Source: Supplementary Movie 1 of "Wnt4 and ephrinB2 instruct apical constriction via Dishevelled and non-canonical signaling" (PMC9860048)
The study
The authors use Xenopus laevis embryos to ask which signalling proteins act in apical constriction, a narrowing of the outer ends of cells, and in closure of the neural tube. They reduce single proteins with morpholino antisense oligonucleotides (MOs).

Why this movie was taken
It compares whole living embryos with different one-sided knockdowns. MO was injected into the D1.1 blastomere on one side at the 16-cell stage; the uninjected side is the internal control. Four embryos are shown side by side, labelled left to right: Control MO, ephrinB2 MO, Ror2 MO, Wnt4 MO. The drawing above shows the injected side in green, on the right, at stages 5, 13, 14 and 17; it is a schematic, not data. Green arrows point to the right side of each embryo, presumably the injected side. The images show no fluorescent marker; brown is presumably natural pigment. Time-lapse from stage 13 to 20, stated as one frame per 10 min (the file may repeat frames); no clock is printed. Scale bars 500 µm (printed as "500mm" in the description).

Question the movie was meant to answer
How does the neural plate on each side change shape over time, and does this differ between the injected and uninjected sides or between the four treatments?

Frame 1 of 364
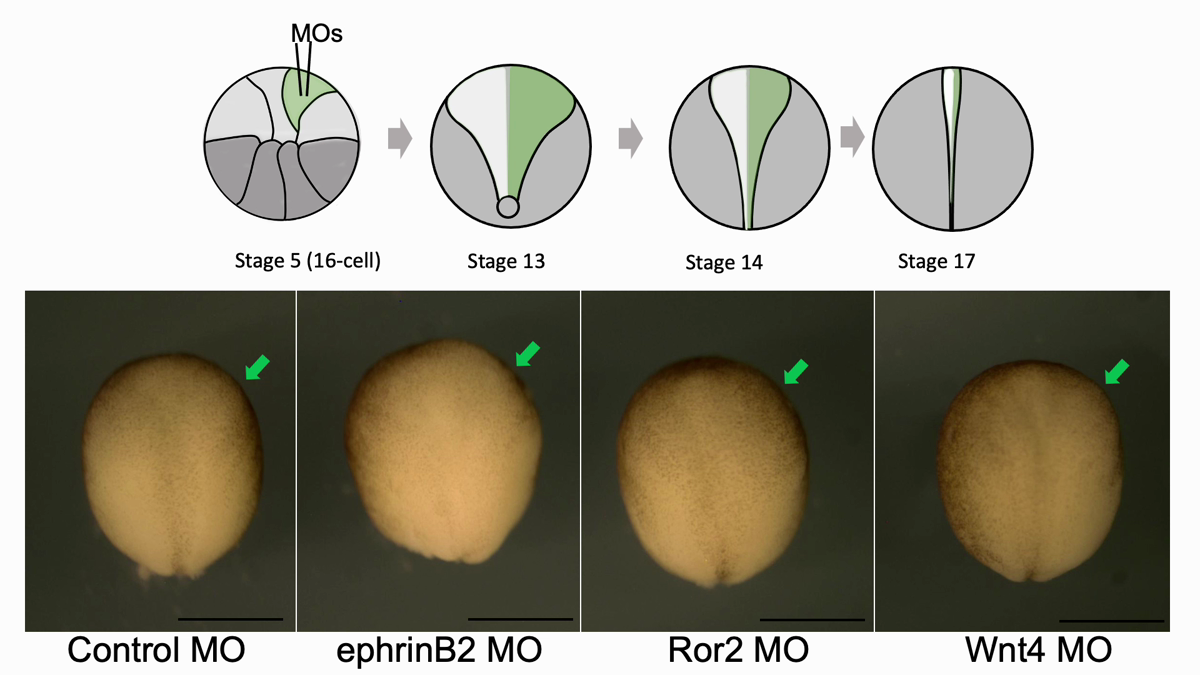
These four Xenopus embryos are at the start of neurulation, when the dorsal ectoderm has become a broad neural plate that must narrow, fold and close into the tube that forms brain and spinal cord. In other work, two processes drive this. Convergent extension makes cells intercalate toward the midline, and apical constriction lets actomyosin shrink the outer cell faces, wedging cells so the plate bends and its borders rise as folds. Wnt4 is a secreted ligand, Ror2 a Wnt receptor, and ephrinB2 a membrane protein that signals through Eph contacts. Depleting each in the D1.1 lineage asks whether half a plate can fold without it, with the other half as control.

At this moment all four plates are still open and essentially flat, with no raised folds, as expected near stage 13. The closing blastopore marks the posterior end as a small notch, and the control and Wnt4 embryos already show a faint midline. Pigment lies in the superficial cells and should concentrate as their apices shrink, but the starting pattern varies: the Wnt4 embryo is darker on its uninjected flank, probably natural variation or tilt. No side-to-side difference in plate shape can yet be assigned to a knockdown.

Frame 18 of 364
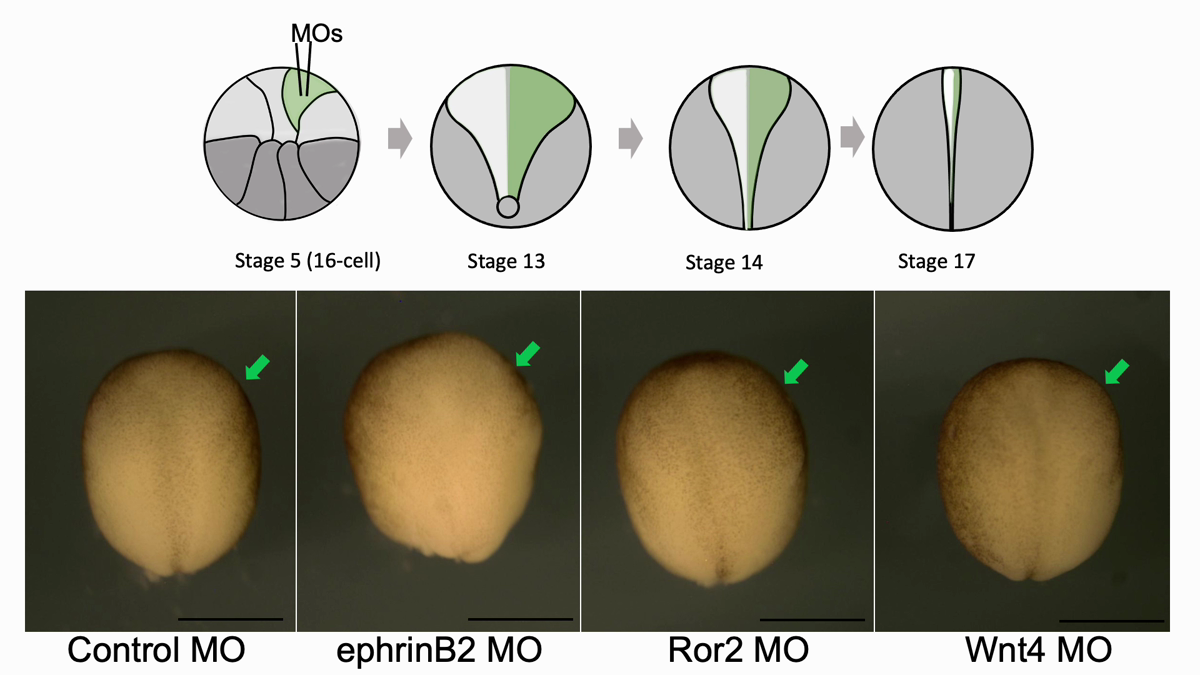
All four plates are still in the flat phase before folding, but the embryos have begun to lengthen. The anterior ends of the control, ephrinB2 and Ror2 embryos advance by about 25 to 35 µm while their tail ends stay put, and the Wnt4 embryo advances by about 10 µm. This is the direction expected of early convergent extension, which in other work comes first and acts in the posterior plate (PMC9340557), although I cannot see cells intercalating. No neural fold has risen on either side of any embryo, and pigment has not gathered into a darker band that would report apices shrinking together. The flank of the ephrinB2 embryo changes by no more than about 5 µm, too little to call a defect.

The file holds each exposure for several frames. The first three embryos have gained four new exposures, about 40 minutes at the stated interval, and the Wnt4 embryo only two, about 20 minutes. The Wnt4 recording therefore runs more slowly, and part of its smaller advance is simply less elapsed time. The similar halves say nothing yet about whether Ror2, Wnt4 or ephrinB2 is needed.

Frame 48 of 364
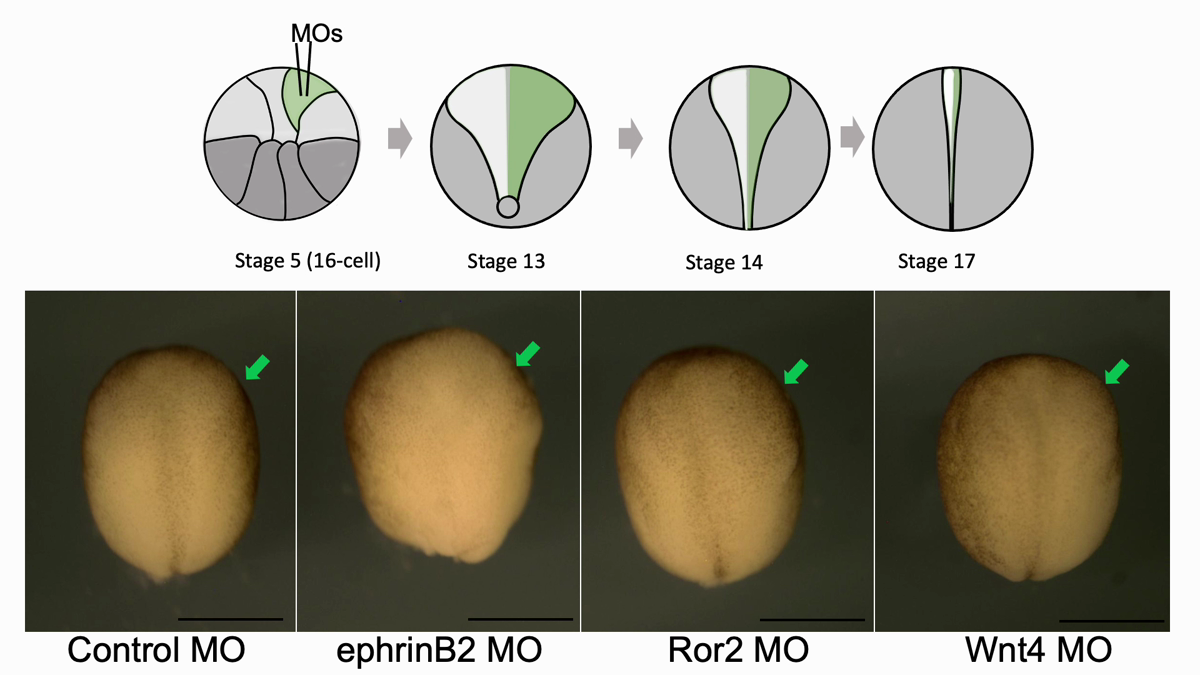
All four embryos, the control included, are lengthening slightly while their plates stay open. Each anterior end has moved forward by roughly 15 to 25 µm with the tail end nearly fixed, and the trunks have barely narrowed. This common direction makes early axial elongation by convergent extension more likely than a chance roll of one embryo, though I cannot see cells intercalating.

In the control and Ror2 embryos, the pigmented midline streak is a little more distinct toward the tail. Midline cells may be crowding together or shrinking their apices, but the change is too slight to separate these. The flanks of the injected side begin to crease just behind the head in the Ror2 embryo and, very slightly, in the ephrinB2 embryo.

No paired folds have risen, yet the halves of the Ror2 embryo already move unequally. Pigmented cells on its uninjected half have drawn some 10 to 15% closer to the midline since the start, while those on the injected half have kept their spacing. In the control both halves have narrowed by about a tenth. This may be an early loss of convergence in the Ror2-depleted half, though a slow roll could add to it.

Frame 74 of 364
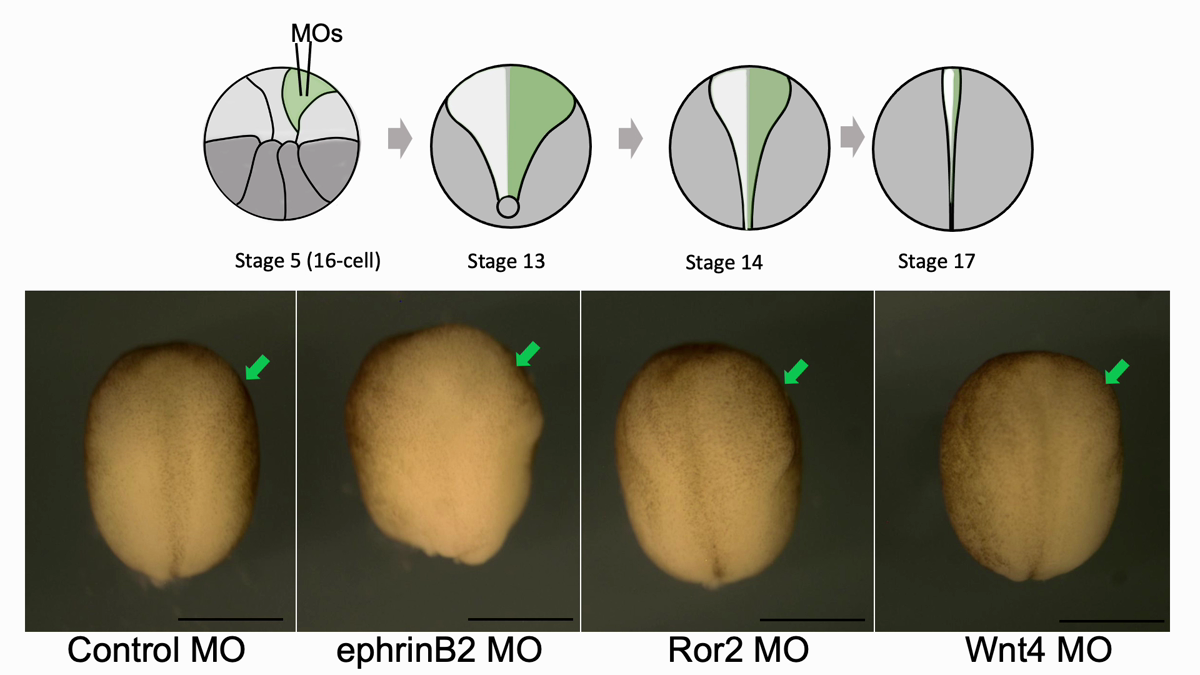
The embryos are probably moving from plate elongation into the earliest shaping of the plate, around stage 14. The control and Wnt4 embryos have each gained roughly 15 µm at the anterior end and lost up to about as much in width, a small but gradual change in the direction convergent extension would produce.

In the control and Ror2 embryos, the pigmented midline now reads as a line running farther toward the head. Midline cells are probably being crowded together or beginning to form the shallow neural groove, and shading in a groove would also darken it.

The Ror2 embryo is becoming clearly unequal. Pigmented cells on its uninjected half have now drawn about 20 to 25% closer to the midline, but those on the injected half by less than 5%, whereas the two control halves differ by only a few percent. Pigment also gathers into a darker patch at the anterior border of the uninjected half, with a weaker counterpart on the injected side; apices shrinking first in the control half would look like this, but so would uneven pigment on a tilted embryo. The injected flank of this embryo and that of the ephrinB2 embryo crease further behind the head. No paired folds have risen, so this is unequal convergence rather than a folding defect.

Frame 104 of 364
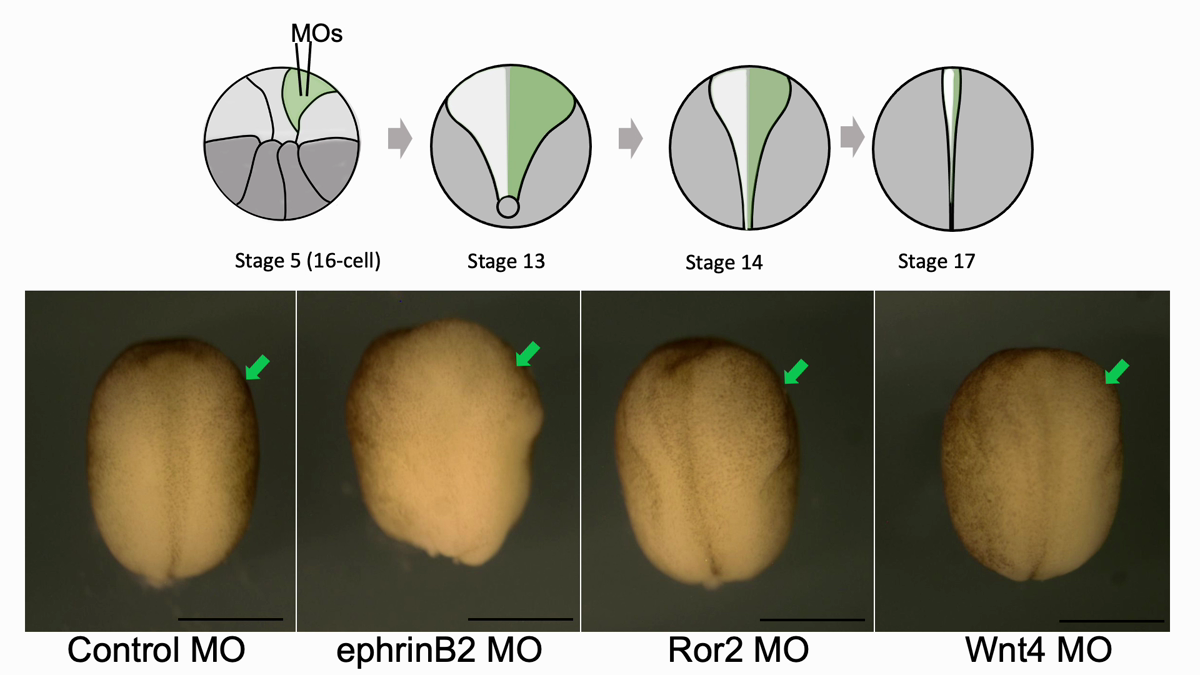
The Ror2 embryo is now shaping its plate visibly. A shallow crease marks its uninjected flank opposite the one on the injected flank, so the tissue between looks broad at the head and narrow along the trunk. Because both sides form it, the injected-side crease is not a knockdown effect; it is probably the outer edge of the rising head and fold tissue.

At the head end of this embryo, pigment steadily condenses into a compact dark streak, and a pigmented wedge behind it ends abruptly at the midline, lying only on the uninjected half. Superficial cells there are probably shrinking their apices, concentrating pigment as the surface bends inward, though shading in a fold would add to it. Pigmented cells on the uninjected half have drawn about 30 to 35% closer to the midline, against less than 10% on the injected half, which keeps scattered pigment and no dark streak. That fits weaker constriction or convergence there, and the difference looks too large for tilt alone.

The control's midline and anterior pigment sharpen more evenly. Wnt4 changes little. The ephrinB2 embryo lengthens without a clear midline groove, while its injected flank indents further behind the head, now by roughly 25 µm, with no counterpart on the uninjected flank. No plate has started to close.

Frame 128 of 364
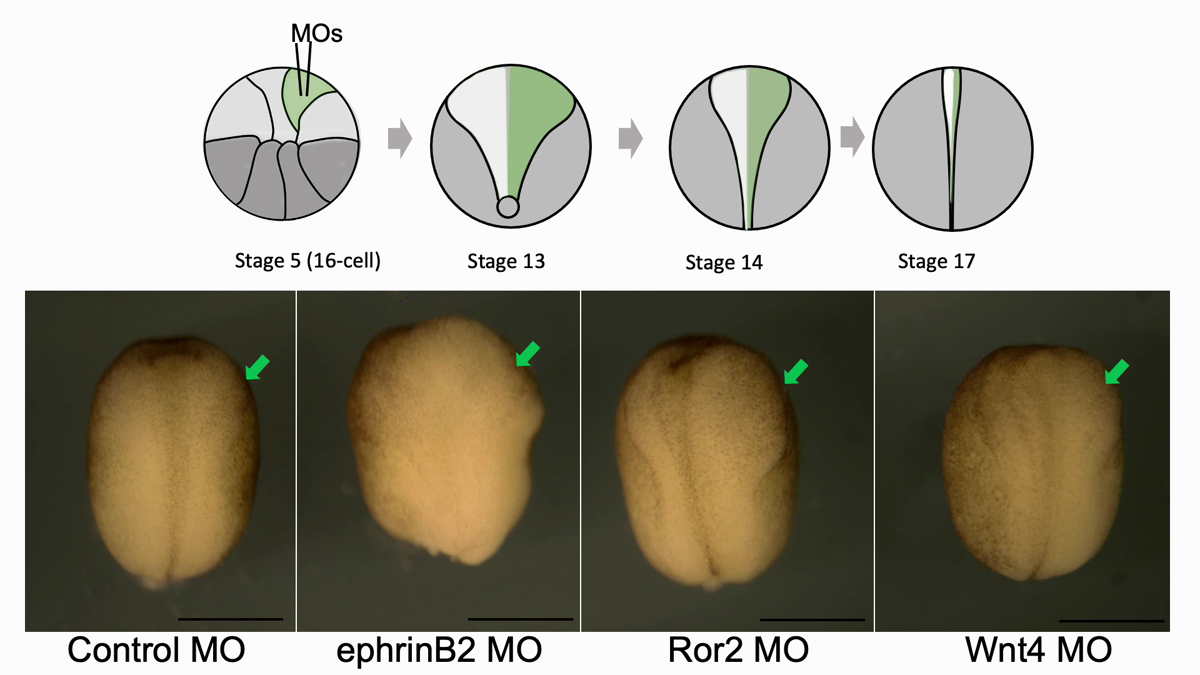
The control embryo is now starting to shape the front of its neural plate. Pigment behind the anterior edge steadily condenses into a short transverse band crossing the midline, with similar strength on both halves. Superficial cells there are probably shrinking their apices as the anterior neural ridge forms, although shading in a shallow bend would also darken it. This symmetry suggests that injection alone does not prevent early shaping, which makes the control a useful reference.

In the Ror2 embryo, the crease on the uninjected flank deepens and the anterior streak darkens, still mainly on that side of the midline. Its injected half has a flank crease but no comparable streak, so the creasing and the pigment concentration may differ in their dependence on Ror2.

The Wnt4 midline becomes slightly clearer, probably as a groove begins. The ephrinB2 embryo still shows no distinct groove or anterior band, but its halves are starting to differ at the head: pigmented cells on the uninjected half have drawn about 15 to 20% closer to the midline since the start, against less than 10% on the injected half. Its injected flank also indents to about 35 µm behind the head. The uneven halves suggest a one-sided defect beginning there, more than a general delay. All plates remain open.

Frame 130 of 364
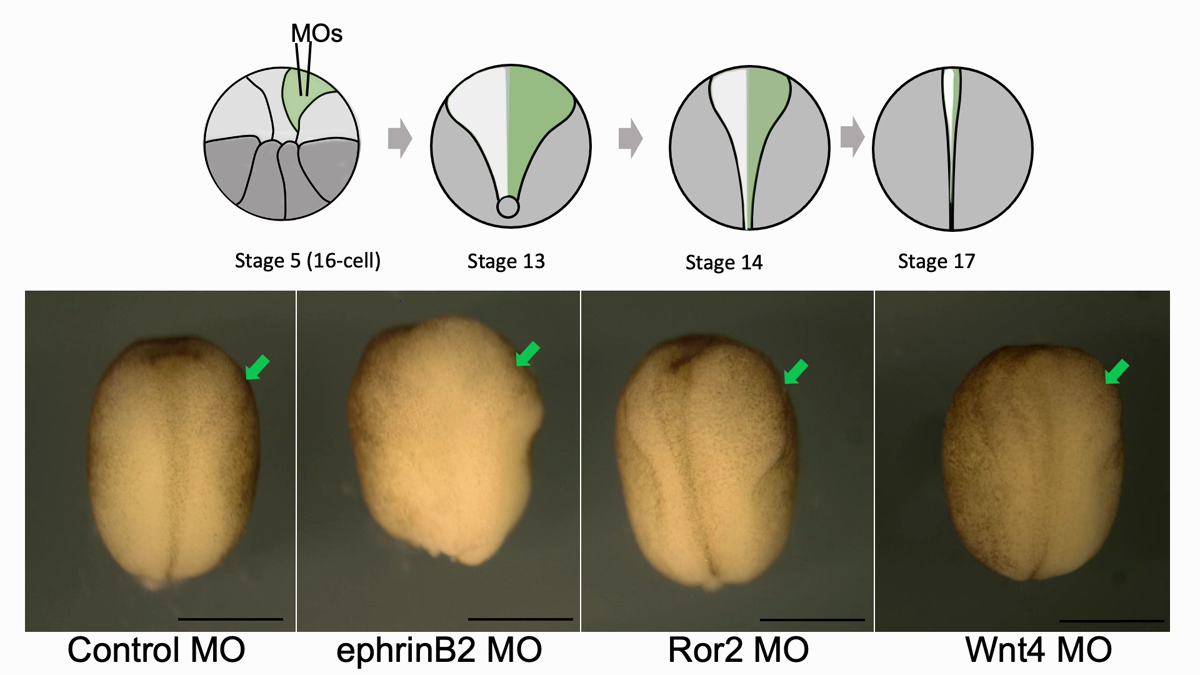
The four embryos did not visibly change shape over this interval. The control keeps its even anterior pigment band, and the Ror2 embryo keeps its darker streak mainly on the uninjected side. The ephrinB2 plate still lacks a clear groove, the Wnt4 midline is no deeper, and no plate has begun to close.

That fits the pace of the tissue. The control, ephrinB2 and Ror2 embryos have each gained one new exposure, ten minutes at the stated interval, while the Wnt4 panel still shows the same exposure. The three new exposures are brighter over embryo and background alike, so their paler pigment is lighting and not relaxing apices. Single cells in other work can shrink their apices in pulses over minutes, but a plate bends only as many such contractions add up, so this view would not show it. The stillness therefore says nothing about whether constriction has stalled on any injected side.

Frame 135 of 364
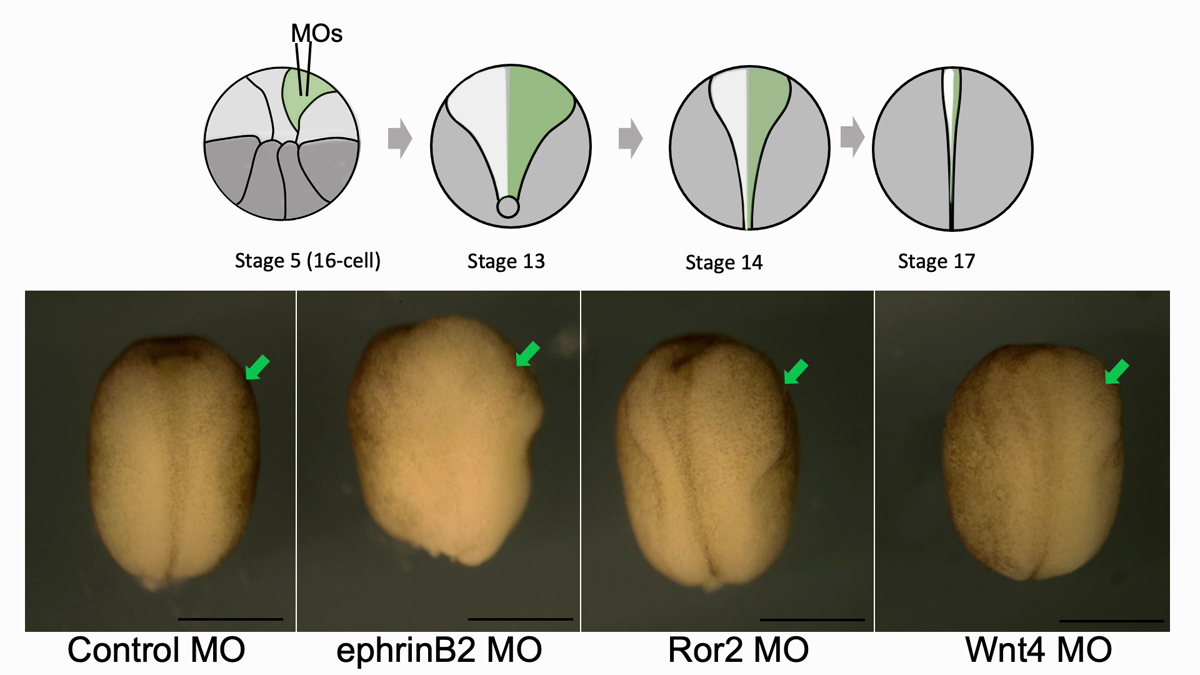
The four plates keep their shape: none narrows measurably, and no fold rises or moves toward the midline. The pigmented regions, including the control's anterior band and the Ror2 embryo's anterior streak, look darker, but the background of these panels darkens in the same single step, back to the level before one brighter exposure. The change is lighting and cannot be read as a burst of apical constriction.

The interval spans one new exposure of each embryo, about ten minutes, during which apices could shrink a little without bending the plate visibly at this scale.

The side-to-side comparison is unchanged. The Ror2 streak still lies mainly on the uninjected side and the control band remains even. The ephrinB2 plate still shows no clear groove, although its injected flank stays indented behind the head where the uninjected flank does not, so that embryo's halves remain unequal.

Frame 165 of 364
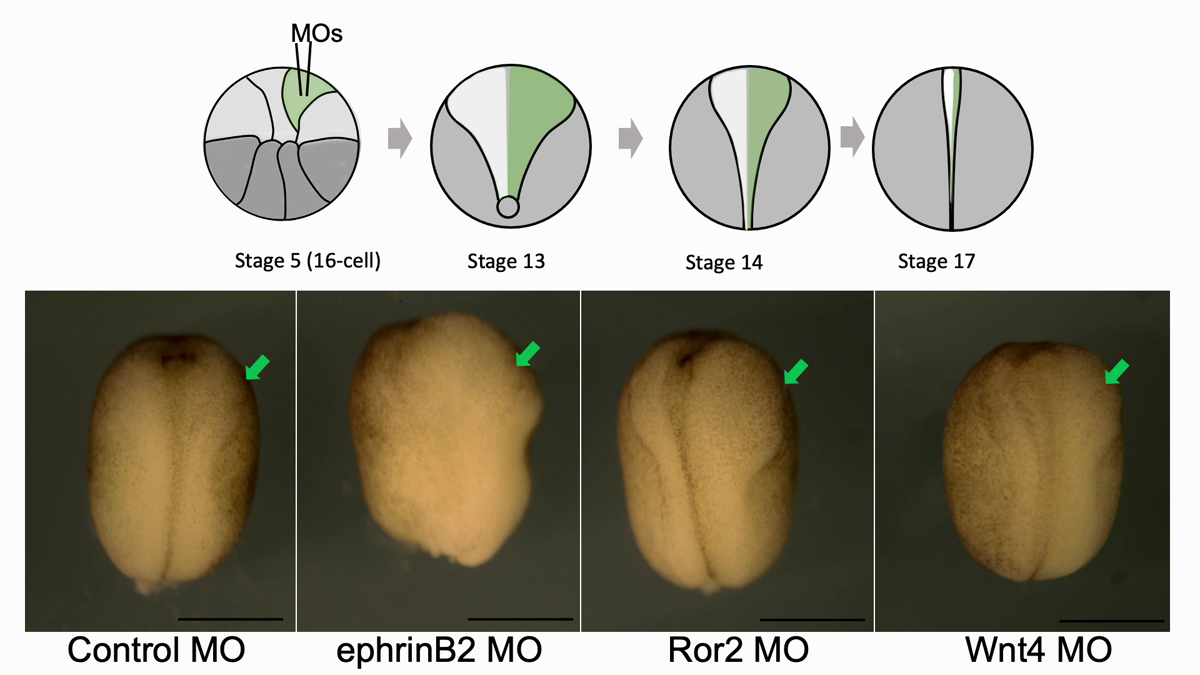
The uninjected half of the Ror2 embryo is now folding. Its half of the plate has shrunk to a narrow pigmented wedge between a rising inner fold edge and the midline, while the injected half stays broad and finely speckled from the midline out to its own flank crease. The anterior streak also darkens and becomes more compact. Since the start, the uninjected half has narrowed to roughly half its width near the midline, but the injected half by about a tenth at most. Probably the control-side cells are constricting their apices and converging together, and the injected half is not following; tilt exaggerates the difference but cannot account for most of it.

In the control embryo, pigment in the anterior band condenses into two darker spots flanking the midline. Paired spots would fit apical constriction starting equally on both sides, although shading in shallow pits could contribute. A faint oblique crease also appears on its injected flank, so such flank creases are part of normal shaping.

The Wnt4 embryo, about two hours younger than the others at this point, gains curved ridges on its uninjected half and a fainter crease near the injected flank, its first hint of unequal shaping. The ephrinB2 plate still forms no clear groove, but its injected flank indents to about 45 µm while its uninjected half narrows further. All plates remain open.

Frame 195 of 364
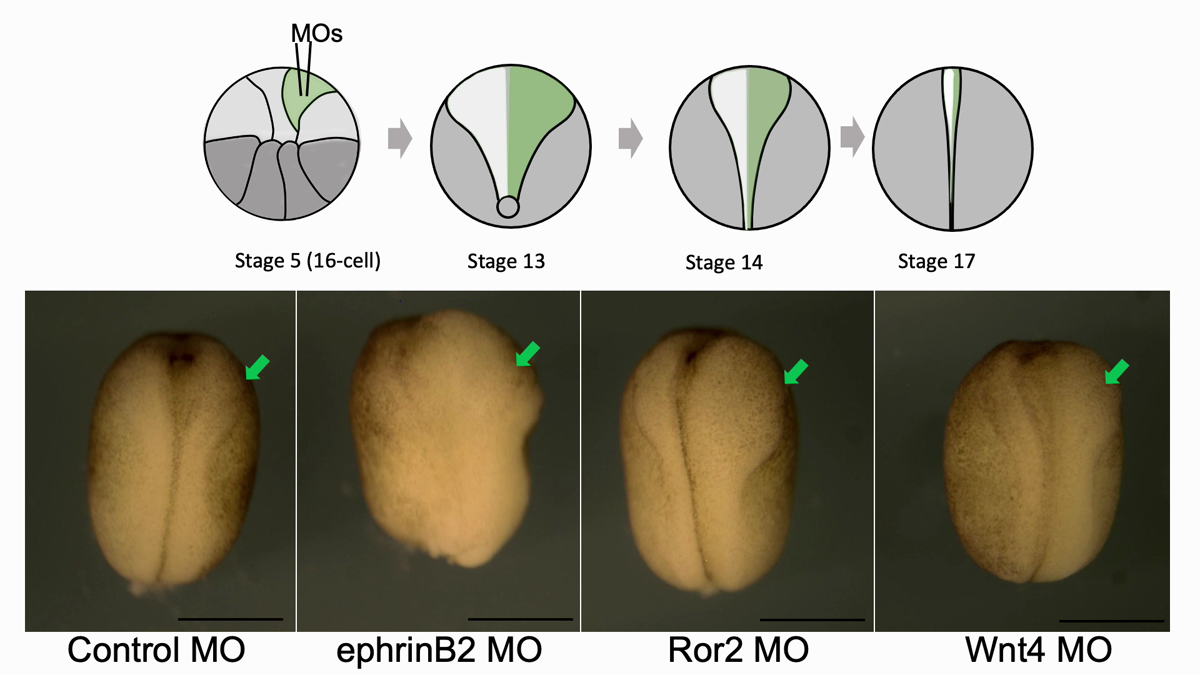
The control embryo is drawing the two halves of its anterior plate together. The paired pigment spots behind the anterior ridge become more compact and sit closer to the midline, and the midline groove darkens. Probably apices are shrinking on both halves while the plate narrows, though a deepening groove would also add shadow.

In the Ror2 embryo, the midline line sharpens along the trunk and the head streak becomes longer and darker. The uninjected fold edge lies close beside the midline, while the injected half stays broad, with finely scattered pigment and no fold near the midline. Dispersed pigment fits apices that have not shrunk; in other work, Xenopus plates in which apical constriction is blocked on one side also lose the pigmented hinge line there and keep a broad, flat fold (PMC3839891). The asymmetry has grown over more than an hour since the last note, so it is not a brief lag.

The Wnt4 embryo's uninjected ridge becomes better defined and an anterior pigment patch darkens mainly on that side. This modestly strengthens its asymmetry. In the ephrinB2 embryo a faint oblique streak begins behind the darkening uninjected shoulder, while the injected half stays smooth. No tube has closed.

